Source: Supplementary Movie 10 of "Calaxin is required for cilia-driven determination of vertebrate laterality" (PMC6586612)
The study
Calaxin, encoded by Efcab1, is a calcium-binding protein associated with the dynein motors of cilia and flagella. The authors made mice and zebrafish lacking it and examined several kinds of cilia and sperm flagella.

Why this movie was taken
It belongs to the set on cilia of the brain ependyma, the lining of the lateral ventricle, comparing Efcab1+/- and Efcab1-/- mice. Tissue slices 150 µm thick were cut from brains of 13 to 17-week-old mice. The bright spots and rings are taken to be 1 µm fluorescent beads added to the medium to trace fluid movement; the cilia are not labelled. Single panel, fluorescence microscope, 20× objective, recorded at 200 frames per second according to the methods; the interval between frames in this file is not stated. A scale bar is drawn but its length is not given. The caption gives only the movie number: the tissue is inferred from the text, and the genotype, probably Efcab1-/-, from the movie order.

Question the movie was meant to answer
How do beads move over the ependymal surface in this tissue, in what direction, how fast and how uniformly?

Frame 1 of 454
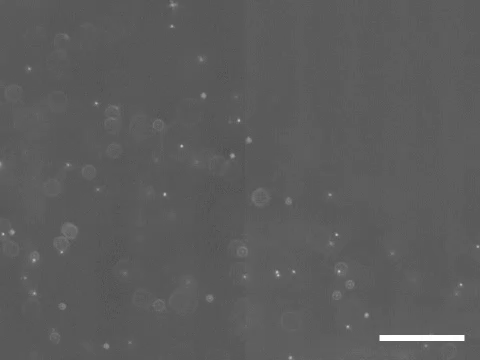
Ependymal cells line the lateral ventricle as an epithelium, and in the mature brain most of them carry a tuft of motile cilia on the surface facing the cerebrospinal fluid. Dynein motors slide the microtubule doublets within each cilium to bend it, and when the cells' beating is aligned in one direction, the tufts together drive a steady current along the ventricle wall. Calaxin is a calcium-binding protein associated with these dyneins, so its loss might alter beat frequency, waveform or coordination, and any of these could slow or disorganise the current. The cilia are unlabelled here, so the beads must report their output: directed, similar drift would indicate coordinated pumping, whereas random jitter would mean only diffusion. The slice is probably from an Efcab1-/- mouse, but the genotype is inferred.

At this moment the beads sample fluid at several depths, sharp points lying near the focal plane and broad rings being beads above or below it. They are scattered over much of the field but scarce in one large area, which may be tissue or simply fluid with few beads; the ependymal edge cannot be identified. A single frame cannot show whether the cilia are beating or the fluid is moving.

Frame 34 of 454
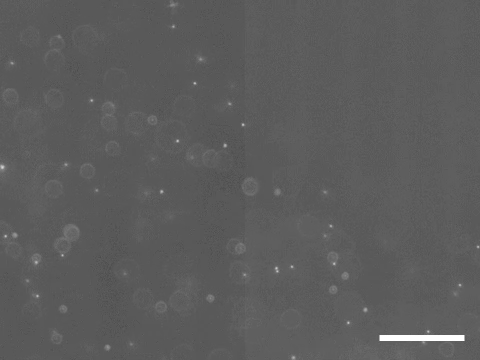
The ependymal cilia are probably beating in a coordinated way, because the nearby fluid moves as an ordered current rather than by random jitter. Beads beside the bead-poor area all travel the same way along its oblique border, by up to about a quarter of the scale bar. Deeper in the fluid they slow, and those farthest away creep in roughly the opposite direction. This shear suggests that the border drives the flow and that the slow counter-movement is return flow in the confined chamber. It corrects my earlier note: the bead-poor area is probably tissue, with the border its ependymal surface.

The fastest border bead does not glide. It swings sideways and surges about every nine frames, by about a twentieth of the bar, probably the push of successive ciliary strokes. A few stuck beads near the border show almost none of this, which argues against stage drift or vibration. If this is Efcab1-/- tissue, its cilia can still propel fluid directionally without calaxin. Whether they do so more weakly requires the Efcab1+/- comparison.

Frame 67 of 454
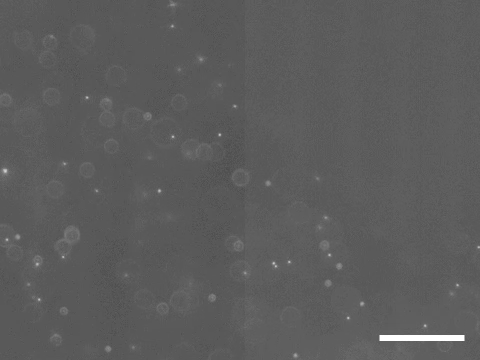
The ependymal cilia keep up a directional current along the wall, delivered in pulses, and that current now appears to feed a recirculating eddy. Beads closest to the border advance by about a quarter of the scale bar in surges separated by near-pauses, with a period of about eight to ten frames, while beads deeper in the fluid cover much less and move smoothly. The pulses probably follow individual ciliary strokes, damped by viscosity farther out. If every frame at 200 per second was kept, that is roughly 20 to 25 beats a second.

Where the wall stream reaches the far side of the chamber, beads turn away from the border. Others then creep back against the stream, around a region of almost stationary fluid. This strengthens the return-flow idea: fluid dragged along a ciliated surface in a confined space must come back somewhere.

Speed also varies along the border, perhaps because beads lie at different distances from the cilia or because pumping is patchy. Some downstream beads blur as they travel, so in-plane displacement can underestimate speed. Stuck beads remain fixed, again arguing against stage movement.

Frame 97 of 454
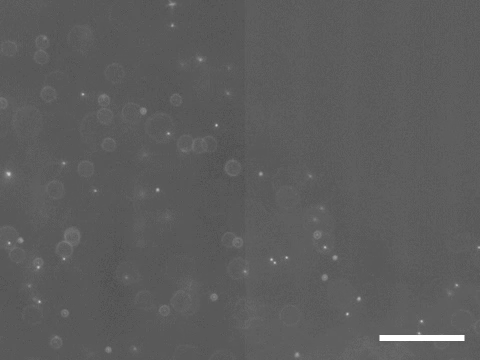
The ependymal surface, through its beating cilia, keeps driving the same ordered current, with no sign of its net direction stopping or reversing. Most beads in the wall stream advance by about a tenth to a sixth of the scale bar. A close trio keeps its spacing while drifting, so transport clearly outweighs diffusion. Among three neighbouring out-of-focus beads, the one nearest the wall travels farthest, as expected if momentum spreads outward from the cilia.

Pumping does not look uniform along the wall. Upstream beads lag, and two near the border barely move, whereas those farther along go faster, perhaps because successive ciliated cells add to the flow, though bead depth could contribute. The eddy persists: beads at its centre hardly shift, while those on the far side creep back.

One bead far downstream beside the border now almost stops advancing, yet keeps swinging by about a twentieth of the bar every nine frames or so, while a stuck neighbour stays still. It may sit among the ciliary tips, where forward and backward strokes nearly cancel, or be held on a beating tuft. Beads in the deeper stream move more smoothly and report mainly net pumping.

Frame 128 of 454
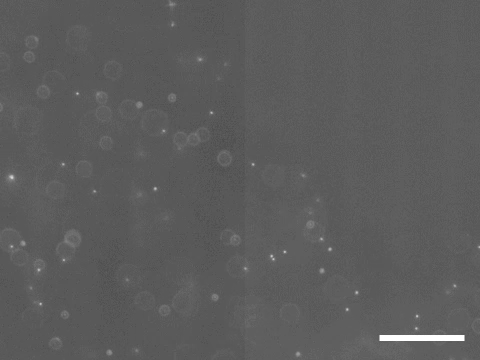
The ependymal surface keeps pumping in the same direction, and the movement now looks clearly three-dimensional. Across the wall stream, several out-of-focus rings shrink as their beads travel and one blurred bead sharpens to a point, while rings in the slow eddy hardly change size. Focus drift would affect both groups, so fluid carried along the wall is probably also moving in depth, perhaps because the cut ventricle wall is tilted or the flow is turning over within the chamber.

Most stream beads advance by about a tenth to a fifth of the scale bar; the fastest one near the border does so in surges, still in the rhythm of about eight to ten frames that I attribute to ciliary strokes. One very defocused bead appears to cover nearly a third, though its faint ring is hard to follow. Near the border, one bead is swept along while a neighbour barely moves, so different depths or tethering are as plausible as patchy ciliary beating. Downstream beads still turn away from the wall, and the slow return flow persists. Calaxin's contribution cannot be separated from this net transport without matched controls.

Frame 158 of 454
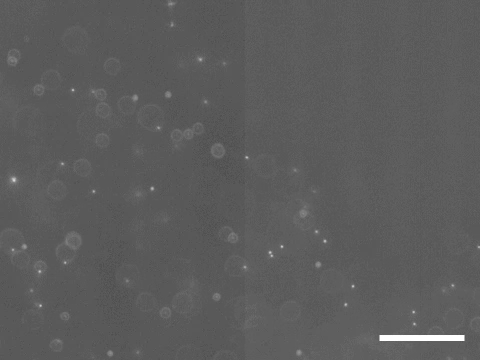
The ependymal surface keeps dragging fluid along at a steady pace, and the shear across the stream is clearest now. Among sharply focused beads, which lie at similar depths, one near the border advances by about a tenth of the scale bar, others farther into the fluid cover roughly two-thirds and then under half of that, and a slightly blurred bead deeper still creeps backward. This gradient weakens depth as the main explanation for the speed differences and fits cilia at the wall as the driver, with viscosity passing momentum outward.

At the downstream end, two out-of-focus beads swing away from the wall and cover a fifth to a quarter of the scale bar, the trailing one closing on the other, while nearby beads move much less. They probably ride a faster layer at another depth, so the turn is not uniformly slow. Several rings again shrink and one sharp bead blurs, supporting a continuing depth component to the flow.

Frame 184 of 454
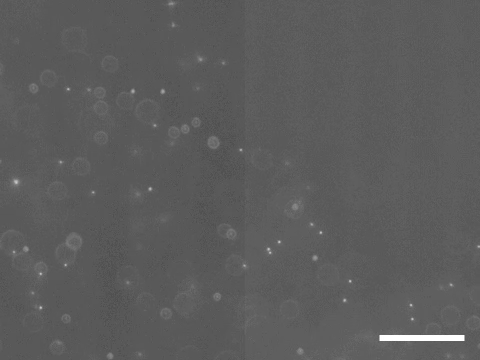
The ependymal cilia are probably still beating without interruption. At this tiny scale viscosity overwhelms inertia, so the current would stop almost at once if they did, yet beads along the border keep advancing. The bead nearest the tissue shows the beating most directly: it swings back and forth with growing strength, by about a twentieth of the scale bar every eight frames or so, while covering about an eighth of the bar. Two sharp neighbours slightly farther out each cover about a tenth in smaller steps, a cluster of three deeper in the fluid manages roughly half of that or less, and the next sharp bead inward barely moves. Beyond it lies the still centre of the eddy. The wall's drag therefore fades to nothing within about one scale bar.

Downstream, the fastest bead covers nearly a fifth of the bar in surges and blurs as it goes, passing near beads that hardly travel and are probably tethered. The overlapping pair that was swinging away from the wall leaves the field, while slower beads creep back on the return side. Transport is thus consistent in direction but uneven in speed, and the genotype's contribution remains unresolved.

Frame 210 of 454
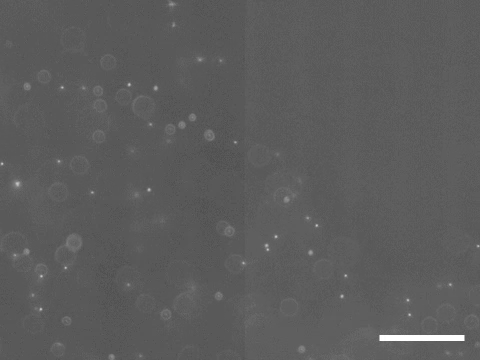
The ependymal current continues unchanged, and this interval shows most clearly that its speed depends on depth as well as distance from the wall. Near the border, a strongly defocused bead and a better-focused one began almost exactly superimposed; both moved the same way, but the former pulled ahead, covering nearly a fifth of the scale bar against about an eighth. Because they started side by side in the image, patchy beating along the wall cannot easily explain the difference; they probably ride in faster and slower layers above different parts of the ciliated surface.

The eddy also looks closed. Stream beads turn away from the wall downstream, others creep back at roughly a third of the stream's speed, and the slow beads at its upstream end edge toward the border again. Such recirculation probably reflects confinement of the slice in its chamber, so it need not signify disordered cilia. Steady motion again points to sustained net pumping, whatever the genotype.

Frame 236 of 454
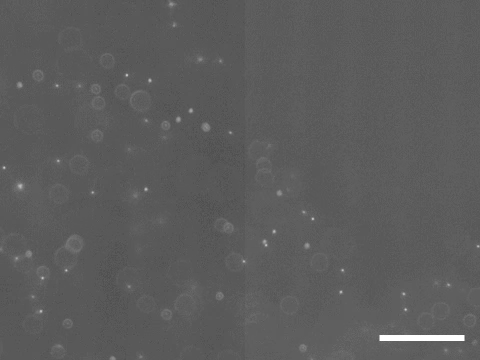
The ependymal surface drives at least one layer of fluid much faster than the focal-plane beads suggest. Two defocused beads near the border each cover about a third of the scale bar, while the better-focused bead that began overlapping them moves only about a ninth in the same direction. The shared direction suggests one coordinated drive with strong shear through depth; the slower bead probably lies farther from the active cilia or nearer a still surface such as the glass. One fast bead's very wide, faint ring appears to tighten markedly, so it is probably also rising or sinking.

Defocus alone does not predict speed: another broad ring just ahead advances by less than a tenth of the bar, perhaps because it lies on the opposite side of focus. Elsewhere the stream, near-still eddy centre and slow return persist. Focal-plane speeds therefore underestimate peak pumping, which matters for any genotype comparison.

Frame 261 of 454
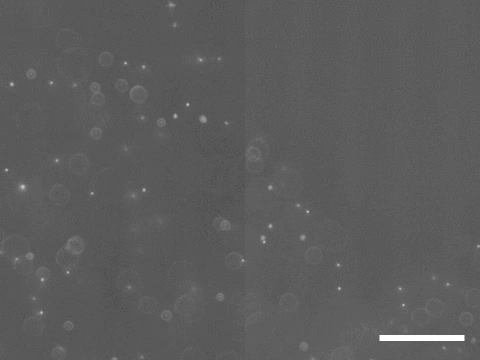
The ependymal surface goes on driving the same steady net current, and downstream the stream now visibly fans out. One sharp bead and its neighbour keep roughly parallel to the wall, covering about a sixth of the scale bar, whereas beads farther from the border turn away and travel less than a tenth. Sharp beads midway along the border advance about an eighth, so fluid near the focal plane does not simply slow as it leaves that stretch. Cilia farther along may add push, or those beads may have entered a faster layer.

Depth still matters: beside the border, two overlapping rings move nearly a fifth of the bar while a broader ring almost superimposed on them shifts only about a twentieth. The eddy centre stays nearly still, and beads beyond it creep back by about a thirtieth to a twentieth. Because the net direction persists, the uneven speeds probably reflect flow geometry as well as any variation in ciliary beating.

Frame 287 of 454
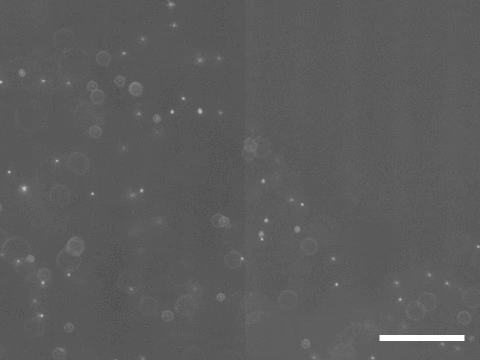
The ependymal surface keeps up its steady net current, and one downstream bead beside the border now takes its push in distinct bursts. It covers about a third of the scale bar, but in surges roughly seven to nine frames apart, each followed by a pause or a slight backward slip, and it blurs as it goes. A sharp neighbour only a fifth of the bar farther from the wall glides on by about a ninth. Strong rhythmic bursts confined to the bead nearest the tissue fit successive ciliary strokes felt at close range. Its larger surges late in the interval may mean that flow in depth carried it nearer the tips; the calm neighbour argues against a general change in beating.

The downstream stream also diverges: this bead veers from the main flow direction, whereas several farther from the border head away from it by about a tenth to an eighth of the bar. Along the border, most mobile beads still advance about a tenth, and tethered beads, the eddy centre and the slow return remain as before. Single-bead speed over a few frames is therefore a poor measure of ciliary performance here, because it depends on stroke phase and distance from the wall.

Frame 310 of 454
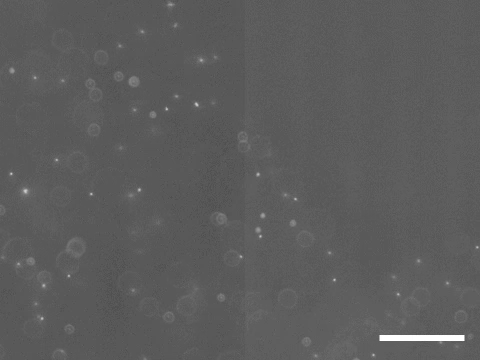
The ependymal cilia probably keep pumping at the same rate, and the shear they create now seems to turn objects as well as carry them. In the wall stream, an elongated bright particle, probably two joined beads, tilts as it drifts about a tenth of the scale bar. It turns the way expected if fluid on its wall side moves faster. This fits momentum spreading from the ciliated surface, though a change of focus could also alter its apparent shape.

Two overlapping beads near the border advance about a tenth to an eighth of the bar. Their rings shrink until they barely touch while their centres stay about equally spaced, so the beads mainly change depth rather than drift apart.

One upstream bead covers about a fifth of the bar and blurs, passing a probably tethered neighbour that stays put. Eddy and slow return persist, so net transport remains directional and steady, but still says nothing specific about calaxin.

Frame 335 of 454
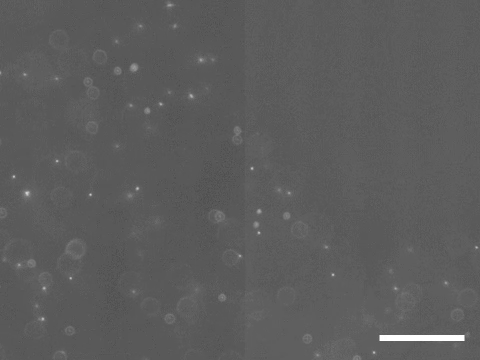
The ependymal surface keeps the overall current steady, and one bead at the downstream turn registers what are probably individual ciliary strokes. It covers about a sixth of the scale bar in regular lurches about nine frames apart, swinging sideways by about a twentieth of the bar and stalling or slipping back between surges. A neighbour slightly farther from the border advances less than half as far, but rocks sideways in step with it, several times more weakly in the forward direction. A stuck bead nearby hardly moves, so stage vibration cannot explain this, and thermal jitter would not be periodic or shared. If every frame at 200 per second was kept, the rhythm is about 22 beats a second, within the broad range reported for ependymal cilia, from about 11 in mice at ambient temperature to 28 in rats at 30 °C (PMC3555703).

The elongated particle travels about an eighth of the bar with little clear further rotation and lies roughly along its path. Elongated objects in shear linger in that orientation, so tumbling remains possible but is not strengthened. Along the border the paired beads still advance about a tenth, and return flow continues at about a twentieth, so net pumping appears unchanged.

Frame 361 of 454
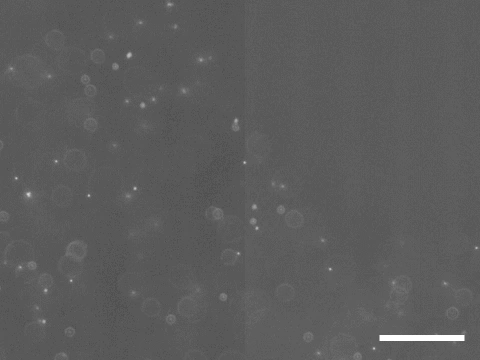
The ependymal cilia probably keep driving the same steady mean current, and their strokes stay legible near the downstream turn. The bead I flagged last time keeps its rhythm of about nine frames, covering about a sixth of the scale bar as it sharpens: it shifts sideways, jumps forward, slows or slips back and jumps again. Its slower neighbour repeats the movement at the same period and a smaller amplitude, while tethered beads stay nearly still and beads deeper in the stream advance smoothly. A shared periodic disturbance that weakens away from the border fits ciliary strokes better than one bead catching on something.

Farther upstream, the border pair also lurches, with a similar period. Its trailing bead covers about a seventh of the bar against the leader's ninth, so their spacing narrows by about a quarter. This revises my earlier view that they mainly changed depth; shear is also moving them relative to each other. Rhythmic motion at two places more than a scale bar apart points to beating along much of the wall. The eddy centre and slow return persist, leaving calaxin's contribution unresolved.

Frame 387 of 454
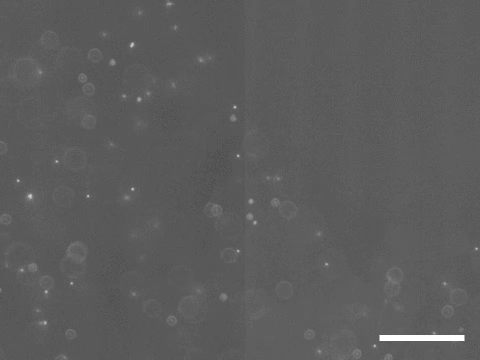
The ependymal cilia probably keep the mean current unchanged, and their rhythm is now plain in the border pair. The pair's leading bead alternates advances with near-pauses about every nine frames, covers about a sixth of the scale bar and sharpens to a point. Its trailing partner, at about a tenth, is clearly uneven too, and the two often shift sideways in opposite directions. Stage vibration would move them together, and a sharp bead slightly upstream and farther from the tissue advances about a ninth of the bar smoothly. The disturbance is therefore local: probably oscillating flow from cilia, felt in different phase by beads at two depths or above different tufts.

The bead at the downstream turn, a separate one more than half a scale bar farther on, keeps lurching at about the same period while covering about an eighth. Similar timing at separate sites makes intermittent sticking an unlikely general cause.

The pair's gap widens by roughly half, as shear would produce. Elsewhere tethered beads and the eddy centre stay still, and return flow creeps at about a thirtieth to a twenty-fifth of the bar.

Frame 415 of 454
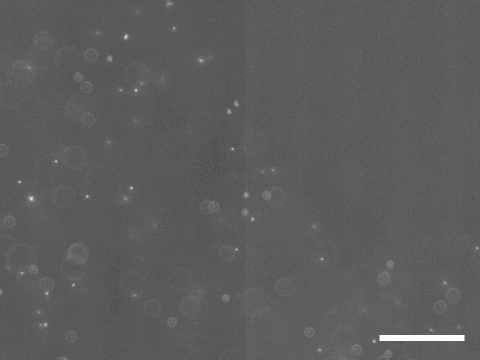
The ependymal surface sustains the mean current, but the leading bead of the border pair now largely drops out of it. That bead advances over the first half of the interval, then stalls and blurs, netting only about a twentieth of the scale bar. It does not come to rest: it keeps swinging sideways by about a twentieth of the bar at roughly the rhythm seen before. Its formerly slower partner covers about a tenth and draws nearly alongside, while a sharp bead just upstream covers the same distance smoothly, and the bead at the downstream turn keeps lurching forward every nine frames. The cilia have therefore probably not stopped. More likely the stalled bead now lies among beating tips, where forward and backward strokes nearly cancel, or is held on a moving tuft; a rigid attachment would not let it swing.

Shear remains strong elsewhere: among two beads along the border, the trailing one covers about a fifth of the bar and the leader an eighth. Farther upstream, two rings shrink together as they advance about a seventh, so flow still carries a depth component. The still eddy centre and slow return persist.

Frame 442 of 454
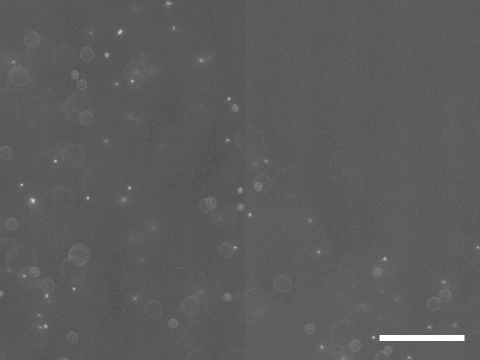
The ependymal surface still drives the mean current, but the bead that led the border pair now moves against it. It slips back by about a twentieth of the scale bar while blurring further, as its partner sharpens and overtakes it, covering about a seventh. A sharp bead slightly upstream advances about a ninth smoothly, so the wall stream has not reversed. Throughout the slip this bead and its partner keep oscillating every eight to nine frames, by about a twentieth of the bar. The backward-moving bead is therefore still being stirred in the ciliary rhythm, and rigid tethering is unlikely, though an elastic link to a beating tuft could do the same. More likely it has moved in depth into a small counterflow, perhaps at the edge of a ciliated patch or among the cilia, where recovery strokes can push fluid backward.

Farther upstream along the border, the trailing ring advances about a fifth of the bar and overlaps the leader, at about a seventh, as expected from faster and slower layers. The still eddy centre and slow return persist, so directional transport continues, with calaxin's contribution unresolved.

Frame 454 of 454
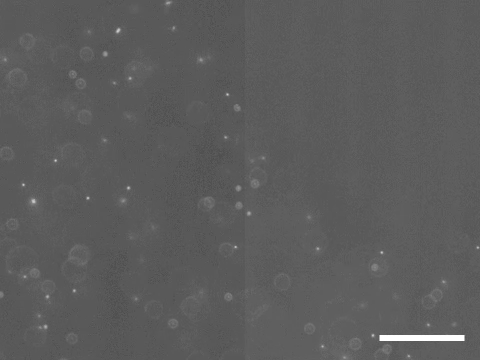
The ependymal surface keeps a directional current to the end, and its fast layer now shows at two places well over a scale bar apart. At each, a broad-ring bead covers about an eleventh of the bar in this short interval, while the smaller ring it overlaps covers about half as much. The same twofold shear at separate sites fits coordinated pumping along the wall better than one strong patch of cilia, although the bead depths are unmeasured.

The stalled bead beside the border swings through about one more ciliary cycle, shifting sideways and partly returning with almost no net advance, while its partner and a sharp bead just upstream each cover about a twentieth. Its backward slip has not continued, so I no longer favour a sustained counterflow; stirring among the ciliary tips or an elastic link to a tuft is likelier.

The eddy centre stays still and the return flow creeps. If this is Efcab1-/- tissue, its ependyma can still beat rhythmically and pump directionally; whether calaxin loss weakens pumping or alters the beat needs depth-matched Efcab1+/- measurements.

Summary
Ependymal cells turn dynein-driven ciliary bending into fluid transport: aligned tufts drag fluid along the ventricle wall, and viscosity passes that motion outward. The cilia are unlabelled and inferred from beads, which from frame 34 moved in one net direction along the presumed ependymal border. Beads nearest the border did so in surges and sideways swings about nine frames apart throughout (34–454), probably individual ciliary strokes; deeper beads moved much more smoothly and stuck beads hardly at all. By frame 67, stream beads turned away from the wall and others crept back around a slow centre, forming an eddy that probably reflects confinement of the slice. The net stream persisted to frame 454. Speed fell with distance from the wall (158, 184) and differed between overlapping beads at different depths (210, 236, 454); shrinking rings implied movement in depth (128, 158). Beside the border some beads stalled or slipped back while still oscillating (97, 415–454). Times are frame numbers; the file would span about 2.3 s only if every frame at 200 per second was kept.

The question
The movie answers this partly. Direction is clear: wall-stream beads travel along the border with the tissue on their right, then turn away, and slow beads return (34, 67, 210). Anatomical direction is unknown. Speed is only relative: stream beads usually cover a tenth to a fifth of the scale bar per roughly 27 frames, the fastest about a third (236, 287), and return beads about a thirtieth to a twentieth. Net transport is steady but uneven across distance and depth, and pulsed near the wall. The pulse of about nine frames would be about 22 Hz at 200 frames per second, plausible for ependymal cilia (PMC3555703), but the frame interval is unstated. In Supplementary Movie 9, filmed in the same format and perhaps the Efcab1+/- partner, beads also recirculate; fast flow reaches deeper (about 0.11 against 0.04 bar per 27 frames at 1 to 1.6 bars from the estimated wall) and the near-wall oscillation is weaker. With one slice each, unmatched depth and inferred genotypes, this cannot be assigned to calaxin. Other work reports abnormal brain ependymal motility in calaxin-null mice although outer arm dyneins look mostly intact by conventional electron microscopy (PMC10139691). If this is Efcab1-/- tissue, directional pumping survives.

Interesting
1. Near-wall beads oscillate every eight to ten frames at several sites, including a turn bead and a border pair over a scale bar apart (34–454). I am confident of the rhythm and that it is not stage vibration, fairly confident that it is ciliary. Image labelled cilia with beads at the full frame rate and compare periods, before and after arresting the cilia.

2. Overlapping beads travel at up to threefold different speeds in the same direction (210, 236, 454). A fast layer probably lies nearer active cilia, so focal-plane speed would underestimate pumping. I am confident of the shear, less so of its geometry. Three-dimensional bead tracking, calibrated from ring size, would map it in both genotypes.

3. Some border beads stop advancing or slip back while still swinging (97, 415–454). They may sit among the tips, where strokes nearly cancel, or hang on a tuft. Confidence in the cause is low. Following such beads beside labelled cilia would tell, and would show whether weak strokes or long backward swings are commoner without calaxin.

